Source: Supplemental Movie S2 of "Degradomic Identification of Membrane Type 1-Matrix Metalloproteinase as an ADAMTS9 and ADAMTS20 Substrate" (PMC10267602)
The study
The authors compare parental human RPE-1 cells (retinal pigment epithelium) with D12, a clonal RPE-1 line in which the secreted metalloprotease ADAMTS9 was inactivated by CRISPR-Cas9. Both lines also lack expression of the related protease ADAMTS20. The study looks for substrates of these proteases and examines how the cells contact their substratum.

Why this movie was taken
It shows live D12 cells on a glass-bottom dish, with imaging begun 30 min after seeding; Movie S1 is the parental-cell counterpart. No siRNA treatment is stated for this movie. It is a single greyscale view combining interference reflection microscopy (IRM) and differential interference contrast (DIC), with no fluorescent marker. In IRM, parts of a cell close to the glass look dark and parts further away look brighter; DIC shows the cell boundaries. Images were taken about 1 min apart for about 2 h (printed clock 00:00:00 to 01:58:59, counted from the start of imaging). Many file frames are repeats. Scale bar 25 µm.

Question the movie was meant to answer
Do D12 cells form close contacts with the glass during this period, and if so when, where and in how many cells?

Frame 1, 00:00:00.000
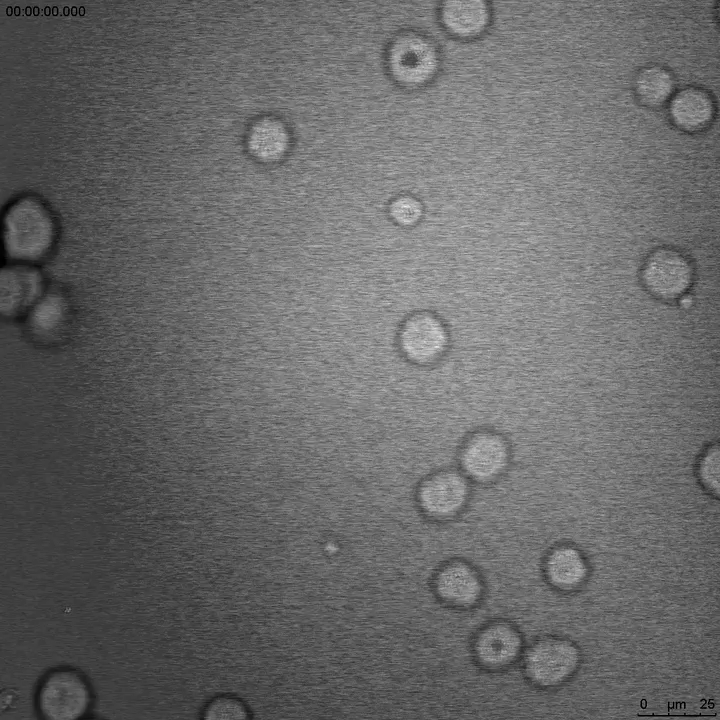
These are D12 RPE-1 cells, epithelial cells that normally anchor to a surface and flatten on it. After settling from suspension, such cells generally bind matrix proteins on the glass through integrins. Actin polymerization then pushes the membrane outward, while adhesions linked to actin bring the underside close to the substrate and hold it there. D12 cells lack active ADAMTS9 and do not express ADAMTS20. ADAMTS9 is known to cleave matrix proteins, including versican and fibronectin, so its loss could alter both the pericellular coat and the matrix the cells grip. The movie tests whether close contacts form without these proteases; IRM would report them as dark areas beneath the cells.

Thirty minutes after seeding, the cells have settled but not spread: nearly all are round, about 15 µm across, alone or in small groups, with no lamellipodia. Most undersides are bright, so their membranes are probably still held away from the glass. Two cells differ, one near the top with a distinct dark central spot and one in the lower group with a fainter one. These may be first touchdown points at the lowest part of each sphere, though interference from a curved underside could look similar. Persistence and outward growth would support true contact.

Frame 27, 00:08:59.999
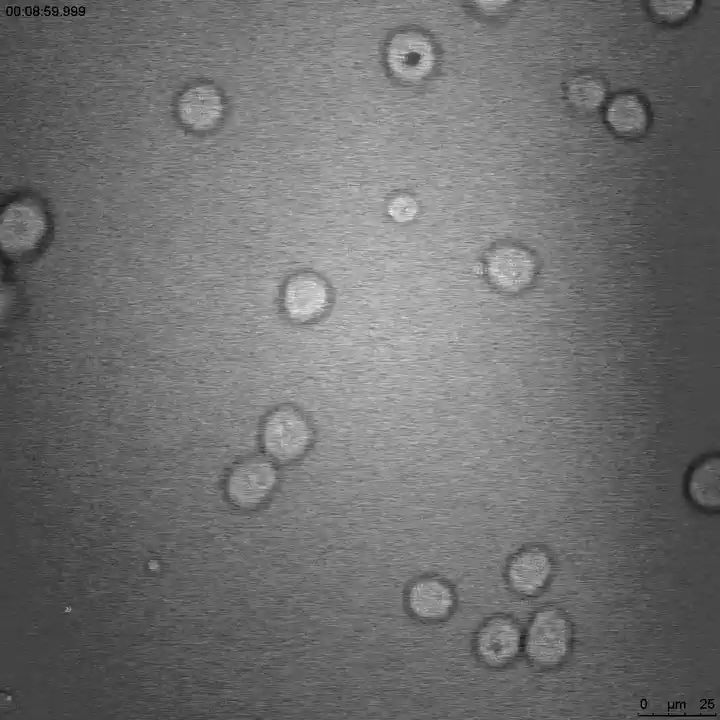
Most D12 cells are still not anchored. They are carried sideways across the glass as round bodies, some by 40–60 µm in nine minutes, probably by slow currents in the medium. A free particle drifts the same way while a speck on the glass stays put, so neither stage movement nor crawling explains this, and no cell extends a lamellipodium. One drifting cell carries a small attached body that passes from one side to the other, as if the cell were rolling or turning.

The two cells with dark central spots barely move. This strengthens the reading that the spots are true contacts, probably early integrin-mediated attachment strong enough to resist the flow. The lower one's unspotted neighbour swings around it, perhaps held by cell–cell adhesion. The upper spot is sharper and darker but hardly wider, so attachment has not led to spreading. A small cell also stays nearly in place without an obvious spot, so weak tethering may escape IRM.

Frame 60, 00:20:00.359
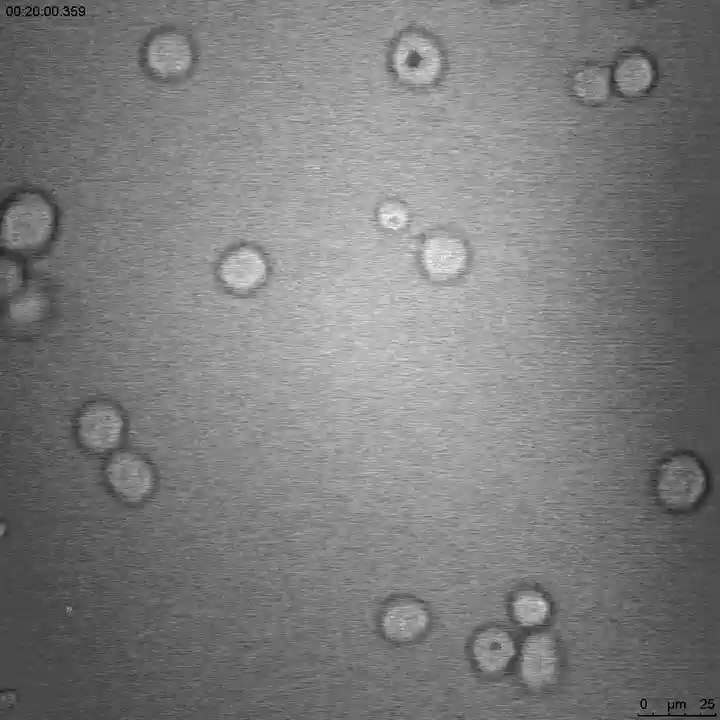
About 50 minutes after seeding, attachment has still not spread through the D12 population: only the same two cells have dark contacts, and neither contact has clearly widened. In the lower cell, the body shifts about 3 µm while its spot keeps its place on the glass, moving from one side of the cell's centre toward the other. This favours a real anchor over interference from a curved underside, which should travel with the body. Integrins may hold this patch without yet driving the actin-based protrusion needed for spreading.

Unanchored cells still drift, singles by about 20 µm and one pair by nearly 50 µm. The pair turns as it travels without separating, so its cells probably adhere to each other better than to glass. Another rounded cell drifts into the lower anchored group. The anchored cell's neighbour briefly looks angular, then oval; with no lasting lamellipodium, this is not evidence of spreading. The small cell moves only about 4 µm, still consistent with weak tethering.

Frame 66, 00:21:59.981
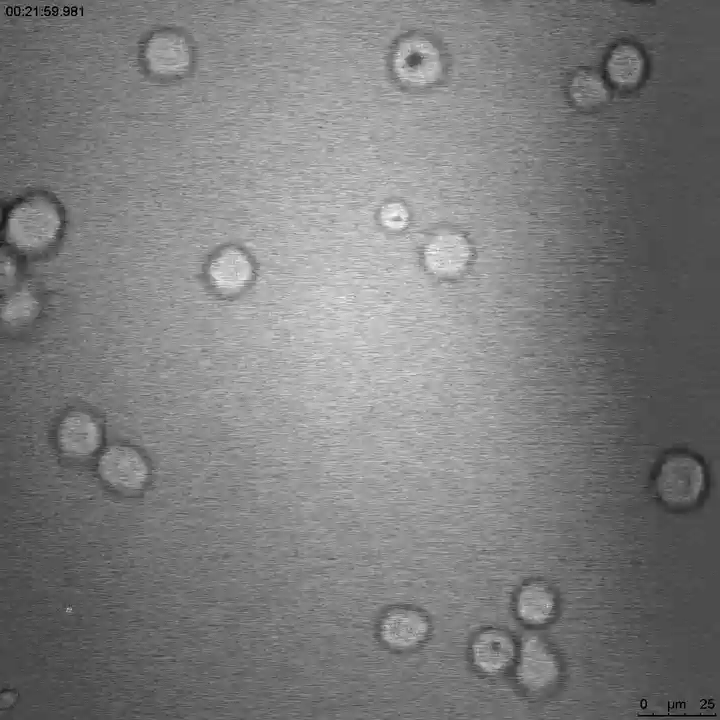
The D12 population is still mostly unanchored, but the small cell that earlier seemed weakly tethered may now be making its own contact. A small dark mark lies just off the centre of its underside and persists over the last two minutes while the body barely moves. The mark is faint and changes from a dot to a slit, so this could be a first integrin-bound patch or merely a shifting gap beneath a loosely held membrane.

The two established contacts stay in place without clear growth, and neither cell extends a lamellipodium. The anchors hold, but have not yet triggered spreading.

Elsewhere, the left-hand pair drifts and turns without separating, its leading cell moving about 7 µm, while a lone cell drifts about 4 µm. In the lower group, the anchored cell's neighbour now tapers toward the newly arrived cell, perhaps through cell–cell adhesion. The darker undersides at the far side reflect uneven illumination rather than new contacts.

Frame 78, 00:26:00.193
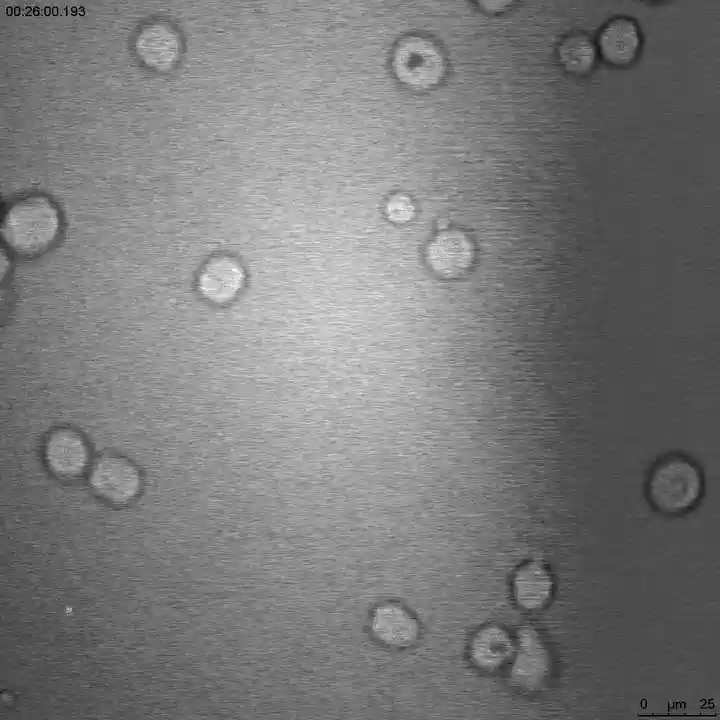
Attachment in the D12 population has stalled rather than advanced. About 56 minutes after seeding, the same two cells remain anchored, their dark contacts fixed on the glass and no wider, with no lamellipodia. Integrin binding may be holding these patches without recruiting the actin-driven protrusion that would enlarge them.

The small cell's possible contact now looks doubtful: its mark shifts toward the edge and nearly fades while the body moves 2–3 µm, so it was more likely a fluctuating membrane–glass gap than a stable anchor. Its larger neighbour shows a small rounded projection that shifts around its margin, either a bleb or an attached fragment on a turning cell.

The cell that joined the lower group moves about 5 µm away, showing a similar projection on its far side. The cell it left stays tapered, so a pull from that contact cannot alone explain the shape. Unanchored cells still drift about 4–12 µm, and both pairs stay together, consistent with cell–cell adhesion.

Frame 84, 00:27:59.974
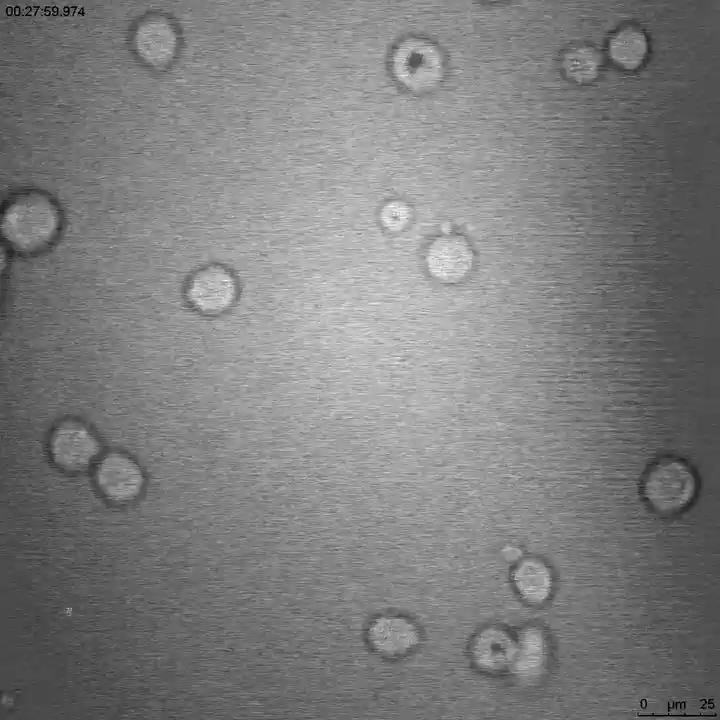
Anchorage is still confined to the same two D12 cells about 58 minutes after seeding. Their dark contacts hold position on the glass. The upper one is slightly more irregular in outline but no wider, and no lamellipodium appears, so these patches are still not driving spreading.

The small cell's mark faded and has returned near its centre after the body moved about 3 µm. A mark that follows the cell is not a fixed anchor, which fits a membrane hovering at a changing distance from the glass.

The surfaces of unspread cells are still changing. The small cell's larger neighbour now shows two rounded projections, and the cell that left the lower group has a clearer one about 5 µm across. These could be blebs, where membrane bulges from a contractile cortex, or attached fragments brought into view as the cells turn. The anchored cell's tapered neighbour has become oblong, so its taper was reversible, not early spreading. Both pairs still drift about 3–4 µm without separating.

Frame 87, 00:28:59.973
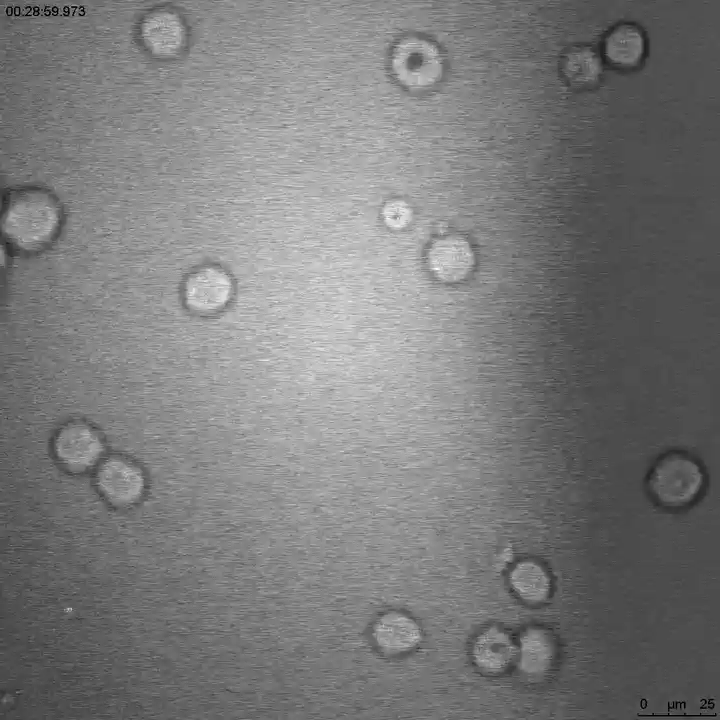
Over this minute the D12 cells gain no new anchorage. The two established contacts stay in place on the glass. The upper one has returned from an irregular outline to a compact, rounded spot, so its earlier irregularity was probably membrane fluctuating at the contact's edge. Its area, about 24 µm² against about 20 µm² in the first 25 minutes, may be marginally larger, but this is too little to call spreading. The small cell's mark remains tiny and variable while the cell moves less than 1 µm, so a stable adhesion still cannot be claimed. The stronger shading on the right is uneven illumination and does not show undersides approaching the glass.

The projections on the small cell's larger neighbour and on the cell that left the lower group are now fainter or smaller. Bleb retraction, driven by a rebuilt contractile cortex, could do this within a minute, but rotation or a focus change could too. The anchored cell's neighbour is rounder again, and unanchored cells shift only about 1–4 µm.

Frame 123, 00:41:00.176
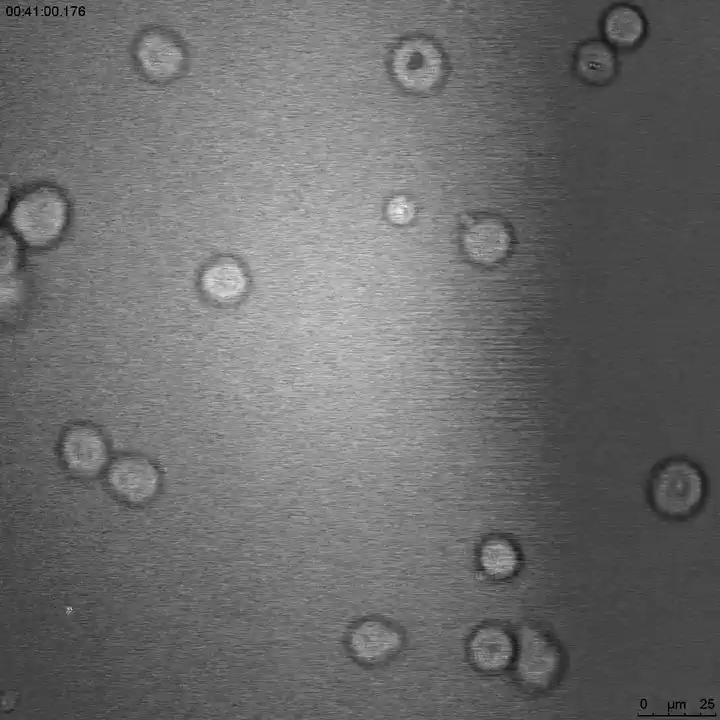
About 71 minutes after seeding, the D12 cells remain rounded and mostly unanchored, with no lamellipodia. The upper cell's dark contact stays in place but has begun to enlarge: it averages about 25 µm² over these minutes, against about 20 µm² during the first 25 minutes, while the cell body is not clearly wider. Adhesion can therefore extend a little beneath a round cell, though far from spreading. The lower anchored cell also holds position, but its spot is now fainter and smaller. Part of that membrane may have lifted off the glass, although fading illumination there could contribute.

In the upper-right pair, one cell now shows a new dark central mark. It could be another touchdown, but it is only just visible and the pair has been turning, so anchorage is unproven. The small cell barely moves, yet its mark is mostly gone, consistent with loose tethering.

Its larger neighbour drifts about 13 µm with its projection still attached. A bleb usually retracts within a minute or two, so the earlier suggestion of bleb retraction now looks less likely than an attached fragment. The cell that left the lower group also drifts about 12 µm. At the left edge, more rounded cells enter beside the large cell, one blurred and probably above the glass.

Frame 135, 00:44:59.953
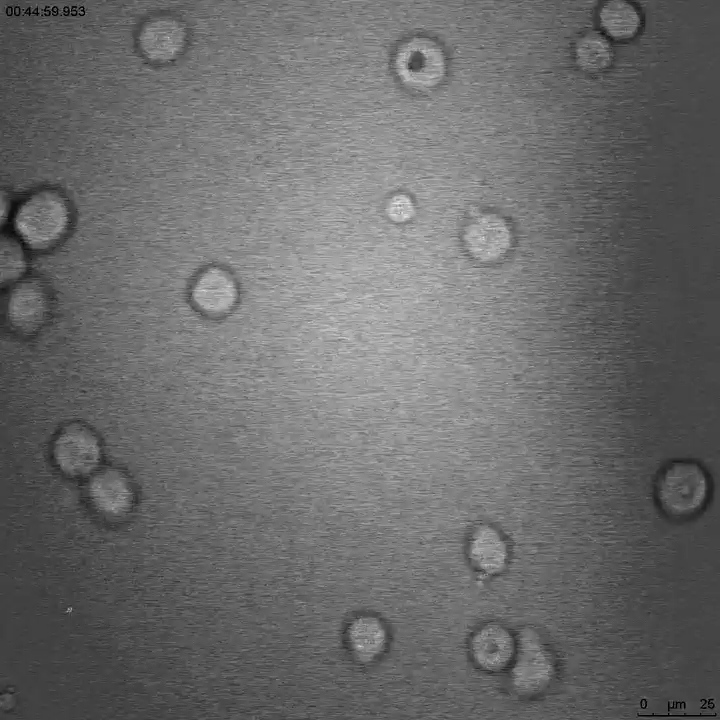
The D12 cells still have only two convincing anchors about 75 minutes after seeding, and neither is driving spreading. The upper cell's dark contact keeps its place on the glass and is, if anything, slightly larger again at about 28 µm². The lower cell's spot is distinct again now that the light there is better, so its earlier fading probably reflected illumination rather than membrane lifting off. The possible third touchdown in the upper-right pair has vanished while both cells shifted about 3 µm, so it was not a lasting attachment.

At the left edge, the blurred cell sharpens and moves about 7 µm inward beside the cluster, probably sinking toward the glass late; its underside shows no dark contact. The left-hand pair stays joined, with one cell swinging about 9 µm around the other, again consistent with cell–cell adhesion outlasting substrate adhesion.

The small cell's larger neighbour barely moves and keeps its projection throughout, favouring an attached fragment over a bleb. Several unanchored cells become oval or tapered, but none extends a lamellipodium.

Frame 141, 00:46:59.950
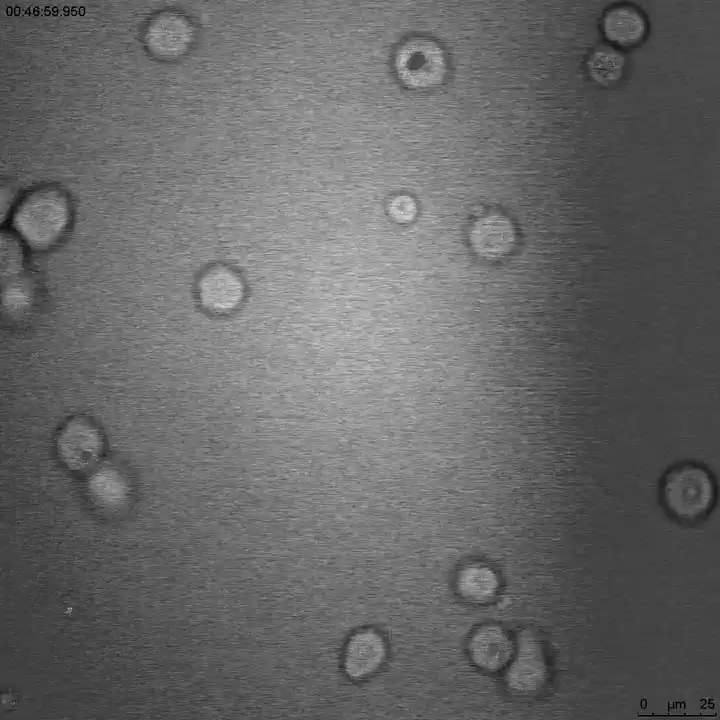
The D12 cells remain stalled about 77 minutes after seeding, with the same two anchors and no lamellipodia. The upper contact elongates slightly but stays in place without clear growth, while the lower one remains under its cell with a less distinct outline.

The left-hand pair tips as a unit: one cell blurs, probably lifting off the glass, while its partner gains a small dark mark near their junction. Cell–cell adhesion evidently holds them together, but the mark may be a brief touchdown or a tilt effect until it persists. The small cell's central dot also returns, and the far-right cell's faint mark travels with its body, so neither shows a fixed anchor.

At the left edge, the cell I described as sinking blurs again and moves back about 5 µm, so it had not settled. The cell that left the lower group travels about 11 µm back toward it; its projection shifts around its margin as its body rounds up, which fits rolling with an attached fragment rather than crawling.

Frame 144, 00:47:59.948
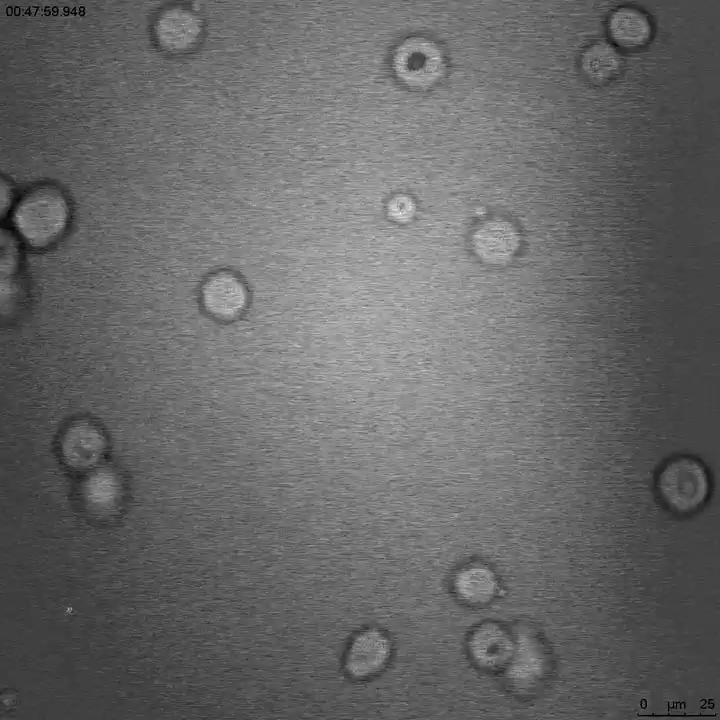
The D12 cells gain no new anchorage about 78 minutes after seeding. The upper contact returns from elongated to compact at the same place, so its stretching was a small edge fluctuation. It sits on top of a slower enlargement, to about 30 µm² now against about 20 µm² in the first 25 minutes. The lower contact is distinct again beneath its nearly stationary cell, even as the cell's partner blurs and probably tilts or lifts off the glass. The partner stays beside it, consistent with cell–cell adhesion tethering an otherwise unattached cell.

In the left-hand pair, the dark mark fades within a minute while one cell remains blurred, favouring a passing touchdown or tilt effect over a lasting anchor. The far-right cell's mark again travels with its body, by about 3 µm. The small cell barely moves and keeps its tiny dot, so loose tethering remains possible.

The small cell's larger neighbour shifts about 2 µm while its projection stays put, now more clearly separated from its margin. This fits a loosely attached or detaching fragment better than a bleb.

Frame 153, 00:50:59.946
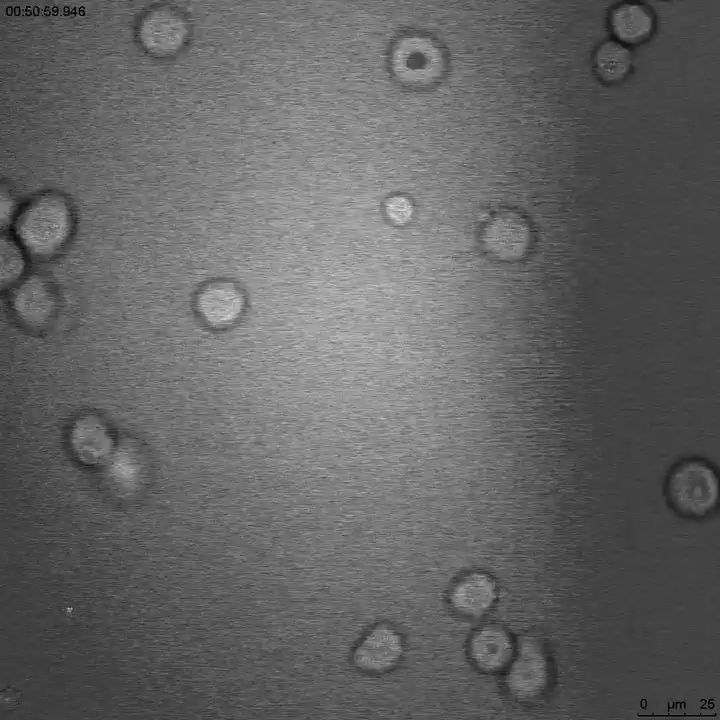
The D12 cells still show just two lasting anchors about 81 minutes after seeding, and neither has progressed to spreading. The upper contact remains compact and in place. The lower cell barely moves over its contact, whose weaker contrast coincides with fading light there and does not establish release.

The anchored cell's blurred partner returns to focus beside it about 4 µm away, supporting a reversible tilt or lift while cell–cell adhesion holds it. The left-hand pair also stays joined: its blurred cell swings about 10 µm around its partner yet remains raised, so cell–cell contact is outlasting contact with the glass. At the left edge, the blurred cell moves inward about 9 µm and sharpens only in the last minute, again approaching the glass without a dark contact.

The small cell moves less than 1 µm although its dot disappears, still consistent with loose tethering. Its neighbour's projection moves back against the margin, so my suggestion that it was detaching now looks unlikely; a loosely attached fragment fits better.

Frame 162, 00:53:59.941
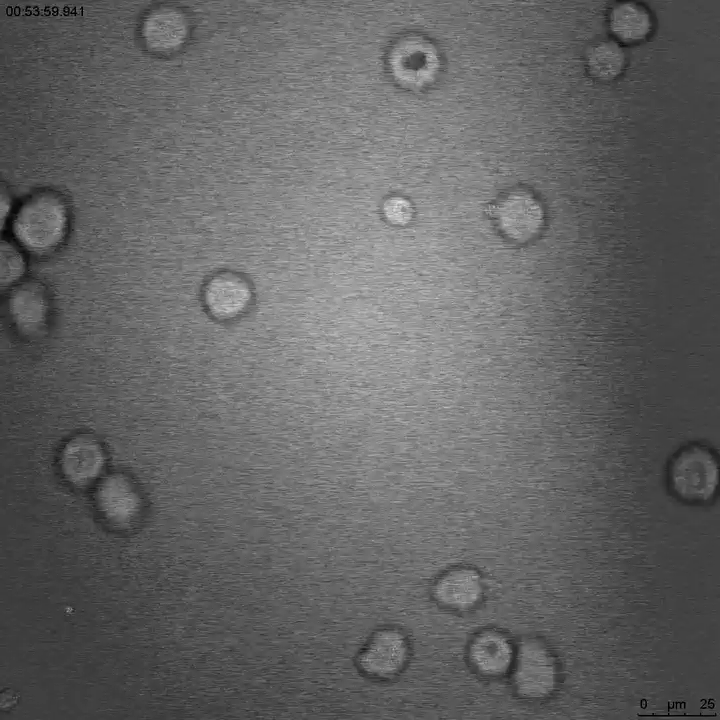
The D12 cells make no new lasting anchorage about 84 minutes after seeding, and neither existing contact drives spreading. The upper contact becomes more irregular but stays within about 1 µm of its place, with no clear growth; similar changes reversed earlier, so this is probably membrane fluctuating at its edge. The lower contact also holds beneath its cell, while the partner stays alongside but remains diffuse, without a dark contact.

In the left-hand pair, the raised cell gradually regains focus as both cells drift about 7–10 µm together. It has probably settled back toward the glass, with cell–cell adhesion holding the pair through the excursion, yet neither has gained a convincing contact.

The small cell's neighbour moves about 8 µm, mostly in the first two minutes, but its projection shifts only 2–3 µm and ends on a different part of the margin. The body probably turns about an attached fragment, which might itself be loosely caught on the glass.

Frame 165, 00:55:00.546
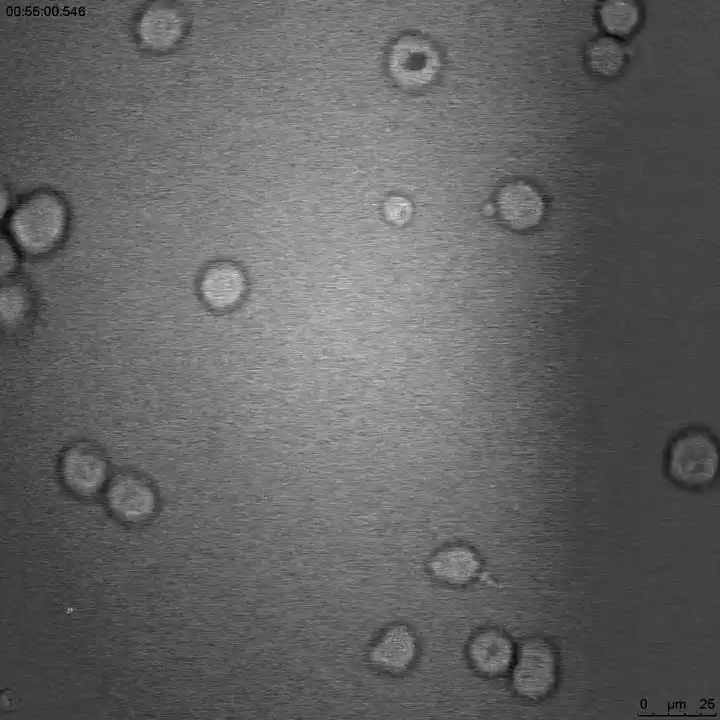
The D12 cells add no anchor about 85 minutes after seeding. The upper cell's contact becomes compact again in the same place, so its irregular outline was another reversible membrane fluctuation. The lower cell does not move, although its spot is less distinct. Its partner regains focus beside it, and the left-hand pair's raised cell is now sharp as the two turn by about 4 µm. Both probably settled back while cell–cell adhesion held them, but neither gains a dark contact.

The cell that left the lower group moves about 8 µm and now carries a thin, beaded strand on its side facing that group. This could be a membrane tether pulled from a weak attachment, or its fragment stretched by flow; it is too narrow to be a lamellipodium. Similarly, the small cell's neighbour shifts about 3 µm while its projection moves only about 1 µm, supporting a fragment loosely caught on the glass. The expanding darkness at the far side is illumination, not adhesion.

